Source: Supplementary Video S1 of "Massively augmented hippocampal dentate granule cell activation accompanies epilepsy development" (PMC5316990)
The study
The authors use multicellular calcium imaging and patch recordings in acute mouse hippocampal-entorhinal slices to ask how dentate granule cells respond to input from the perforant path, in control mice and at several times after pilocarpine-induced status epilepticus.

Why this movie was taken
It is the control member of a set of five (control, then 3-7 days, 14 days, 2-3 months and 6 months after status epilepticus). The slice is from a control mouse (C57BL/6). Granule cells are bulk-loaded with the calcium dye Oregon Green BAPTA-1 (greyscale; brighter when calcium rises, which in these cell bodies reports action potentials). Single-panel swept-field confocal view, 40x lens, 256 x 256 pixels. The perforant path is stimulated at 400 µA, 10 pulses at 1 Hz; a white circle at bottom right marks each pulse. Playback is stated to be real time; the methods give 55 frames/s for imaging, but this file's exact frame interval is not stated. No clock or scale bar is visible in the supplied frames.

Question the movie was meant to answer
Which granule cells, and how many, show calcium changes when the perforant path is stimulated, and how do these relate to each pulse?

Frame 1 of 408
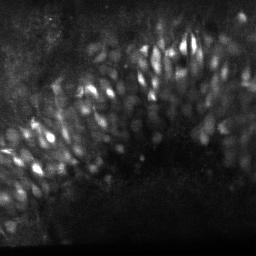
The granule cells of this control dentate gyrus are at their pre-stimulus baseline: no pulse marker is showing, and their somata form a packed, curving band, the granule cell layer. The hazier tissue above the band is probably the molecular layer, where perforant path axons from entorhinal cortex release glutamate onto granule cell dendrites. The darker zone below is probably the hilus, into which granule cells send mossy fibre axons bound for CA3. Several somata are elongated across the band, as expected of neurons with dendrites at one pole and an axon at the other.

In other work, healthy granule cells fire sparsely because they rest at very negative potentials and because local GABAergic interneurons, recruited by the same input and by granule cell firing, quickly curb excitation. The dentate therefore acts as a gate on cortical activity. The ten pulses will test how many cells that gate lets reach spike threshold.

Some somata are already much brighter than their neighbours, but one frame cannot show that they are firing. Uneven Oregon Green BAPTA-1 uptake, depth in the slice, resting calcium or poor cell health could each explain it. Only a transient rise above a cell's own baseline, timed to a pulse, will count as a response.

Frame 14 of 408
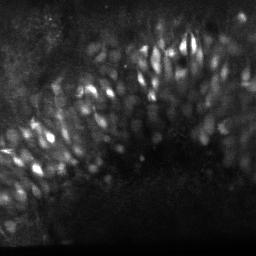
The granule cells remain at rest: no pulse marker has appeared, and no soma shows a calcium rise that stands out from the frame-to-frame flicker. Without perforant path drive, the cells are probably sitting well below spike threshold, as expected from their negative resting potential, although calcium imaging of somata cannot show voltage directly.

The brightest somata hold a nearly steady signal, with no stepwise rise and decay of the kind a spike-evoked transient would produce. This weakens the idea that they were caught at the onset of firing and favours a standing difference in dye loading, depth or resting calcium. The interval is only a small part of the recording, so it cannot exclude rare spontaneous spikes. Small rises could also be missed in the brightest cells if the high-affinity dye or the display is near saturation.

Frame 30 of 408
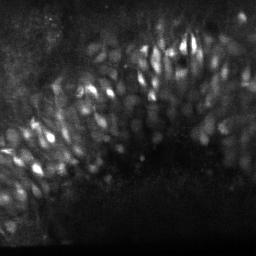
The first perforant path pulse brings a scattered minority of granule cells into action: the marker appears at frame 27, and by frame 30 these somata have jumped several percent above their own baselines, most of the rise coming within a single frame. That abrupt onset, in separate cells with quiet neighbours between them, fits calcium entering through voltage-gated channels during an action potential. The changes are small against the cells' standing brightness, so they are easy to miss by eye.

The responding somata are mostly dim ones, and the brightest cells hold their level. Their brightness is therefore a standing difference, not a sign of firing.

The haze of the probable molecular layer rises too, by only one or two percent and without cell outlines. It probably reports calcium in perforant path terminals and in granule cell dendrites, and so is independent evidence that the volley arrived. The silence of most somata then probably means that their depolarisation stayed below threshold, as expected from a negative resting potential and feed-forward inhibition.

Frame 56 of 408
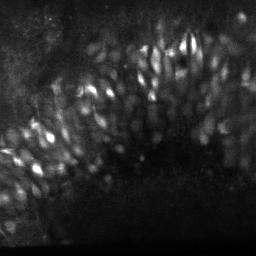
The responding granule cells now clear their calcium: after the sharp rise to the first pulse, their fluorescence falls back smoothly toward baseline by frame 56. This rise and decay is the usual form of a spike-evoked somatic transient, with buffers and the dye holding calcium while pumps and exchangers remove it.

Roughly 30 of about 135 somata that can be outlined, about a fifth, rose more than 3% above their own baselines, against none to two in matched stretches without a pulse. Typical rises are 5 to 10%. The count is approximate, because blur from neighbours can add cells; a stricter test that subtracts each cell's surroundings gives about half as many. In other work, about 16% of wild-type mouse granule cells answered a short train of 400 µA perforant path pulses in slices (PMC8920506), so a minority of this size fits a working gate.

The faint haze of the probable molecular layer recovers much faster than the somata, so it is not simply blurred light from them. Most other somata dim slowly and evenly, which fits dye bleaching.

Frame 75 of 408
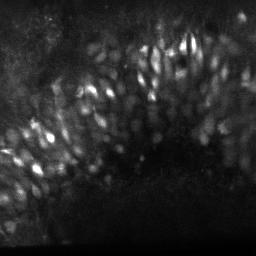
The second perforant path pulse makes a similar minority of granule cells fire again: its marker shows from frame 57, scattered somata jump within a frame or two, and by frame 75 most of the rise has decayed. The cells that answered the first pulse largely answer this one, so the responders are a fairly fixed group, not a random draw each time. Stronger perforant path input, weaker inhibition or greater intrinsic excitability could each set them apart.

The responses are not guaranteed, however. One dim soma near the hilus rose about 12% after the first pulse and does not respond to the second. Such all-or-none failure is what a neuron close to spike threshold would show, and it supports action potentials as the source of the transients.

Response onsets lie 27 frames apart, so at the stated 1 Hz each frame lasts about 37 ms. The responders' rise then decays with a time constant of nearly half a second, slow enough to leave a little calcium when the next pulse comes.

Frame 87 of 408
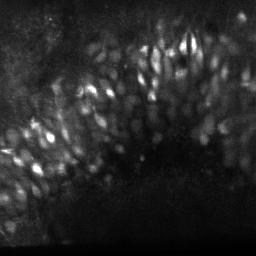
The responding granule cells finish recovering from the second pulse and then fire again to the third, marked from frame 84: their somata step up within about two frames and are still high at frame 87. No cell fires late in the quiet stretch before the marker, so activity in this layer is tied to the afferent volley.

The dim soma near the hilus that missed the second pulse answers this one at full size. The missed spike was therefore a failure of that trial, not loss of the cell or of its dye. A spindle-shaped soma within the layer rises more to this pulse than to the first two, about 16% against 10%. Larger steps in one cell probably mean an extra spike, because in other work granule cell calcium signals grow in proportion to the number of action potentials (PMC8920506), but the spikes themselves are not recorded here.

The brightest somata again show no measurable step.

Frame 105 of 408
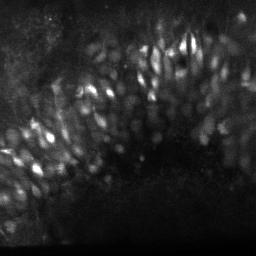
The granule cells that fired to the third pulse clear their calcium again, falling most of the way back by frame 105, about 0.7 s after the response began. The fall is smooth, with no second rise that would point to late or repeated firing.

Recovery between pulses is almost but not quite complete. Before the second and third pulses the responders sat about 2% higher, relative to silent neighbours, than before the first. This is the small residue expected when a transient with a half-second time constant is repeated every second, so it need not mean that the cells are becoming more excitable. It does not build up from the second pulse to the third.

The number of responders is also about the same for each of the three pulses, roughly 30 of 135. The restraint on the rest of the layer, probably inhibition together with the negative resting potential, is therefore neither strengthening nor failing at this slow rate.

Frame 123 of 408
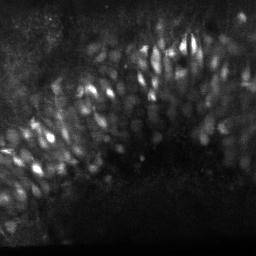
The granule cells answer the fourth perforant path pulse, marked at frame 111: by frame 112 or 113 about 30 scattered somata have stepped up, and by frame 123 they are well into their decay. Silent cells lie directly beside responding ones throughout the band, from the molecular-layer side to the hilar side. A volley that reaches a whole patch of dendrites therefore picks out individual cells, as expected if each soma's own balance of excitation, inhibition and threshold decides whether it fires.

The spindle-shaped cell again gives a rise of about 16%, larger than its first two, while the dim hilar-side cell that failed earlier barely responds this time. Trial-to-trial variation of this kind within a stable group suggests that some members sit close to threshold.

Each cell's rise is only a small fraction of its standing signal. In other work, calbindin provides about half of the calcium buffering in mature granule cells (PMC8333054), which would help keep a brief spike-evoked rise small.

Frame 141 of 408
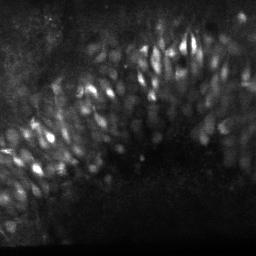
The granule cells recover from the fourth pulse and the same minority fires to the fifth: the marker appears at frame 138, somata step up at frame 139, and they are still raised at frame 141. Nearly 30 cells respond, as before, and nothing fires late in the interval before the marker.

Responders are found mainly among the dim and moderately bright somata. In the brightest quarter of the layer almost none shows a pulse-locked rise. Only a couple of cells are saturated over most of their area, so display saturation cannot explain this. These bright cells may hold more resting calcium, which would leave the high-affinity dye little room to respond, or they may be unhealthy or simply silent; the movie cannot separate these.

The layer's slow overall dimming continues in silent cells as well as responders, as bleaching would produce, and it does not hide the steps because each is measured against the frames just before it.

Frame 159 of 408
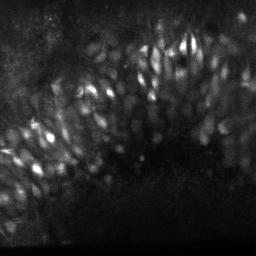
The responding granule cells clear the calcium from the fifth pulse, falling steadily from frame 141 to 159 while their silent neighbours show only slow dimming. Halfway through the train, the layer has answered every pulse with roughly the same number of cells and nearly the same average rise.

Firing does not spread or echo. Each volley evokes one step and one decay, with no second peak and no recruitment of neighbours during the following second. In other work, healthy granule cells make few direct connections with each other, whereas mossy fibre sprouting after status epilepticus can add recurrent excitation. Because some cells here do fire, a strong recurrent loop had a chance to show itself, so its absence is mild evidence for the healthy arrangement. Weak or brief recurrent excitation would still escape somatic calcium imaging at about 37 ms per frame, and inhibition could also suppress it.

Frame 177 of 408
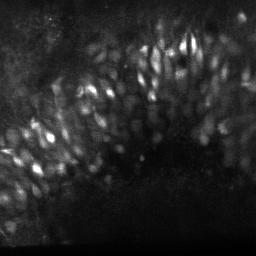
The granule cells respond to the sixth perforant path pulse, marked from frame 164: about 30 somata step up by frames 165 to 167 and are partly recovered by frame 177. Some individual cells miss the trial, including a dim soma at the hilar edge that had answered each of the first five pulses at 8 to 12%, but the size of the responding group stays the same.

This far into the train, the result bears on whether inhibition wears down. Activity-dependent loss of GABA release should let more cells through with each pulse, yet the count neither grows nor shrinks. In other work, granule cells in slices keep a stable ratio of inhibition to excitation during 5 and 10 Hz perforant path trains even as both weaken (PMC12697386), so a steady gate at 1 Hz is unsurprising. The movie does not measure inhibition, and excitation and inhibition could be falling together.

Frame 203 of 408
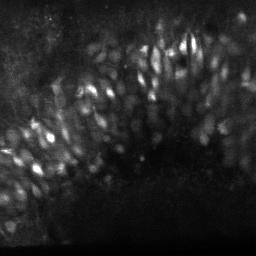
The granule cells recover from the sixth pulse and answer the seventh, marked from frame 192: responders rise at frames 193 to 194 and are decaying by frame 203. About 34 somata pass the 3% mark, within the spread of earlier pulses, and the spindle-shaped cell again peaks near 19%.

A firing minority means that both forms of inhibition could be at work. Feed-forward inhibition is driven directly by perforant path axons; feedback inhibition needs granule cells to fire and excite interneurons, which a few dozen cells in this field alone could begin to do. In other work, inhibition follows perforant path excitation by only about 3 ms at onset, and is several times stronger in vivo, pointing to a large feed-forward part (PMC12697386). A single volley would then leave only the most strongly driven or most excitable cells to reach threshold. Interneurons are not identified in this movie, so this division of labour is inference.

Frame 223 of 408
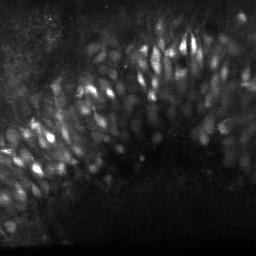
The responding granule cells complete their recovery from the seventh pulse and fire to the eighth: the marker appears at frame 220, somata step up at frame 221, and they remain raised at frame 223. About 29 cells respond, so the active fraction has held near a fifth through eight pulses.

Individual cells still drop out. A ring-like soma at the molecular-layer border answered the first seven pulses at about 8 to 9% and gives no clear rise to this one. Because the rest of the group responds, the failure lies in that cell's own synaptic drive or threshold and not in the stimulus.

A small, largely repeatable set of active cells is the sparse output attributed to the dentate. In other work, such sparseness is thought to help similar cortical inputs produce distinct outputs to CA3. Here one input is simply repeated, so the movie shows a stable selection of cells but does not test that separation.

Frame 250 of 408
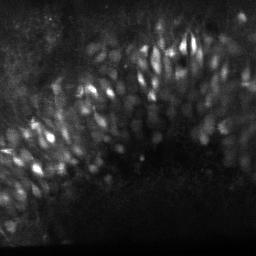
The responding granule cells decay from the eighth pulse and then fire to the ninth, marked at frames 247 to 249: about 31 somata step up at frames 247 to 249 and are still raised at frame 250. The soma at the molecular-layer border that missed the eighth pulse answers this one with its largest rise so far, about 10%, so its failure was temporary.

The spindle-shaped cell again rises about 16%. Its responses fall into smaller ones near 8 to 11% and larger ones near 16%, which could reflect one spike against two, though without recorded voltage this remains a guess. Calcium buffering and dye binding both shrink and slow such signals, so cells that fired only once may be under-counted, especially where the dye is already bright.

The average response in the group is close to what it was at the start, so neither transmitter depletion nor dye bleaching has weakened it much.

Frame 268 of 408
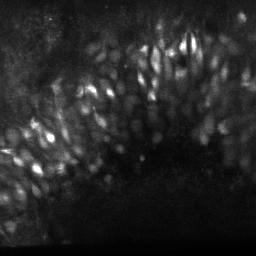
The granule cells that fired to the ninth pulse clear their calcium from frame 250 to 268, returning smoothly toward baseline with no late or repeated rise. Their calcium handling still keeps pace with the train: before each pulse since the second, the responders have sat about 2% above silent cells, with no further climb.

The layer as a whole has dimmed gradually. Silent somata have lost about 8% of their starting signal, fastest at the beginning and more slowly later, and the loss is shared by cells that never responded. That pattern fits photobleaching of the dye and not calcium being pumped out of an activated layer. Because it is slow and shared, it hardly affects a step that takes one or two frames, but raw brightness from early and late frames should not be compared without correcting for it.

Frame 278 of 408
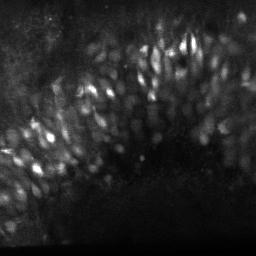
The granule cells fire to the tenth perforant path pulse, marked at frames 275 to 277: about 29 somata step up at frame 276 and are still raised at frame 278. The stated ten pulses have now been given, and each was followed by a rise in a similar number of cells.

The group is stable but not fixed. Among the consistent responders, each pulse recruited about three quarters, and about ten cells answered all ten pulses. The border soma that returned at the ninth pulse drops out again here. A core of reliable cells surrounded by others near threshold is what a graded range of synaptic drive, inhibition and excitability would produce.

The small, fast rise of the molecular-layer haze is also present at this pulse and no weaker than before. Arrival of the volley therefore did not visibly fail during the train, so the silent majority cannot be explained by a gradual loss of afferent input.

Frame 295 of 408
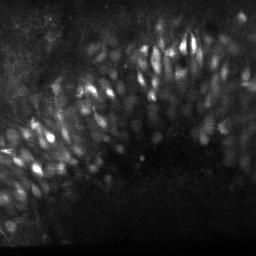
The responding granule cells clear the calcium from the tenth pulse, and by frame 295, about 0.7 s after the rise, most of it has gone. The decay is smooth, with no sign that firing continues once the drive stops.

The soma at the molecular-layer border stayed near baseline on this trial, but over the train as a whole its activity reached its dendrite. Averaged across the ten pulses, a thin process leaving that soma toward the probable molecular layer brightened by about 6% and then decayed, much more than the tissue beside it. In other work, spikes that travel back into the dendrites of granule cells raise calcium there (PMC5059477), which would explain a shared signal in soma and process. Local synaptic calcium entry could add to it, and these frames cannot separate the two. The direction of the process also supports placing the molecular layer on that side of the band.

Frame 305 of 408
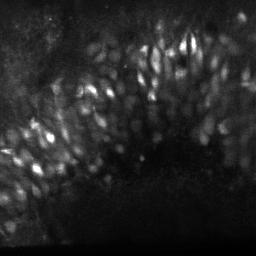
The responding granule cells settle back to baseline by about 1 s after the tenth pulse, and no new step appears from frame 295 to 305. An eleventh pulse would have been due at about frame 303; no marker shows and no group of somata rises, so the drive has ended. The absence of a response exactly when the cells would next have fired confirms that the earlier transients depended on the stimulus and were not a spontaneous 1 Hz rhythm.

In other work, afferent input can set off persistent firing in semilunar granule cells, with sustained activity of hilar interneurons and prolonged inhibitory barrages in granule cells (PMC11370351). No somatic activity of that kind is visible here so far, but those cell types are not identified, and subthreshold barrages would escape this dye.

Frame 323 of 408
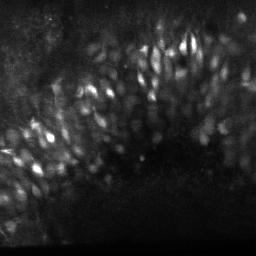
Nearly all granule cells rest at baseline about 1.7 s after the final pulse, but two somata near the hilar edge of the band change on their own. One steps up by about 10% near frame 315, roughly 1.4 s after that pulse, with the fast onset of the evoked transients and while its neighbours stay flat. It is probably a spontaneous spike or short burst. The other climbs slowly from about frame 310, over several hundred milliseconds, which is unlike the evoked responses; it could be a glial cell, since ester dyes also load glia and their calcium signals are slow (PMC11727817), or a neuron with altered calcium handling.

For the rest of the layer, this quiet stretch probes what happens as inhibition wears off. In other work, GABA-B currents evoked in mouse granule cells decay with time constants of about 150 to 190 ms (PMC11334949), so inhibition from the last pulse has probably faded. No general rebound firing follows, so negative resting potential, and perhaps tonic inhibition, can keep most cells quiet without afferent drive.

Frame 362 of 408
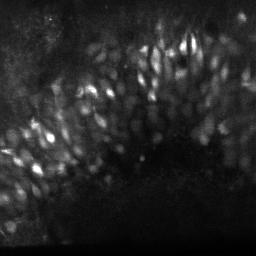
The granule cell layer as a whole stays quiet through about 3 s after the final pulse: the cells that fired to the train show no further steps from frame 323 to 362, and no group of neighbours rises together. The two exceptions near the hilar edge continue on their own courses. The slow riser reaches a plateau about 10% above its earlier level, and the other cell shows a second, smaller rise around frame 348. Because they are isolated, they do not suggest a spreading or self-sustained discharge.

The former responders now sit level with silent cells, slightly below where they stood in comparison before the train. Their calcium has therefore been fully cleared, without a lasting plateau.

Both responders and silent cells go on dimming slowly, including the faint cells on the molecular-layer side. Since the loss is shared, dye bleaching explains it better than falling calcium.

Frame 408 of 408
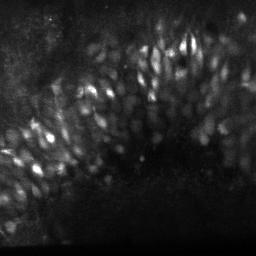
The granule cell layer ends the recording quiet, nearly 5 s after the tenth pulse. No group of cells fires late; only the isolated soma near the hilar edge rises once more, around frame 375, and its slowly rising neighbour along that edge stays raised. Silent somata have lost about 9% of their starting signal to what is probably bleaching, so the cells' calcium is at rest although their raw brightness is not constant.

Over the whole train, each of the ten pulses evoked calcium rises in roughly 30 of about 135 outlined somata, about a fifth, and largely the same ones each time. The great majority stayed silent although a small pulse-locked signal in the probable molecular layer shows that the volleys arrived. This is what a control dentate should do if negative resting potential and inhibition hold most cells below threshold, though the movie tests neither directly. Blocking GABA-A receptors would show how many silent cells the same pulse could then fire, and the movies after status epilepticus can be compared with this sparse, stable response.

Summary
Dentate granule cells receive entorhinal input through the perforant path and pass it to CA3. Here their somata form a curving layer between the probable molecular layer and hilus. In other work, these cells rest at very negative potentials, are relatively silent in slices and receive strong feed-forward inhibition (PMC3540408).

Ten pulse markers appear, starting at frames 27, 57, 84, 111, 138, 164, 192, 220, 247 and 275. At 1 Hz this gives about 37 ms per frame, so the first pulse comes at about 1 s, the last near 10 s, and the recording lasts about 15 s.

After every pulse a scattered minority of granule cells rises sharply, typically by 5 to 10% of its own baseline, then decays with a time constant of nearly half a second. The group size stays the same through the train, there is no progressive build-up, and no general firing follows in the nearly 5 s afterwards. Two isolated cells near the hilar edge change on their own late in the recording. Silent cells dim by about 9% overall, most likely by bleaching.

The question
The movie answers it, with an approximate count. About 28 to 34 of some 135 outlined somata, roughly a fifth, rise more than 3% at each pulse, against none to two in stretches without a pulse. A stricter test that subtracts each cell's surroundings gives 11 to 17 cells. Small rises in single cells are the least certain, because blur and subthreshold calcium could contribute.

Rises begin within a few frames of the marker, with one step per pulse and no delayed firing during the train. The responders are largely the same cells each time: about ten answer all ten pulses, and others miss some trials outright, as neurons near threshold would. Responders lie at all depths of the layer, mostly among dim and moderately bright somata. The movie cannot show how many spikes each step contains or what keeps the other cells silent.

Measured in the same way, the area of brighter tissue rising more than 3% is about 16% in this slice, 64% at 3 to 7 days after status epilepticus, 9% at 14 days, 77% at 2 to 3 months and 57% at 6 months. These are single slices, so they illustrate the contrast and do not establish it.

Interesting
First, the brightest granule cells almost never respond, while their dimmer neighbours do. This is fairly certain; its cause is not. Only a couple of cells are saturated over most of their area, so high resting calcium, heavy dye loading, poor health or true silence are all possible. Ratiometric imaging, viability staining and patch recording of bright and dim cells would separate these.

Second, one cell at the molecular-layer border brightens together with a thin process directed toward the molecular layer. This probably shows spikes travelling back into its dendrite, with synaptic calcium entry as the alternative. An isolated bright cell farther out on the same side shows no pulse-locked rise and dims about twice as much as the layer; it could be an interneuron, an astrocyte or a displaced granule cell. Dye-filled patch recording would settle both.

Third, the haze of the probable molecular layer rises about 2% at each pulse and halves within about 0.1 s, faster than the somata. It probably combines calcium in perforant path terminals and dendrites, and it indicates that the volleys reach this field. Blocking glutamate receptors would leave the presynaptic part, and blocking GABA-A receptors would show how many silent cells the same volley could fire.

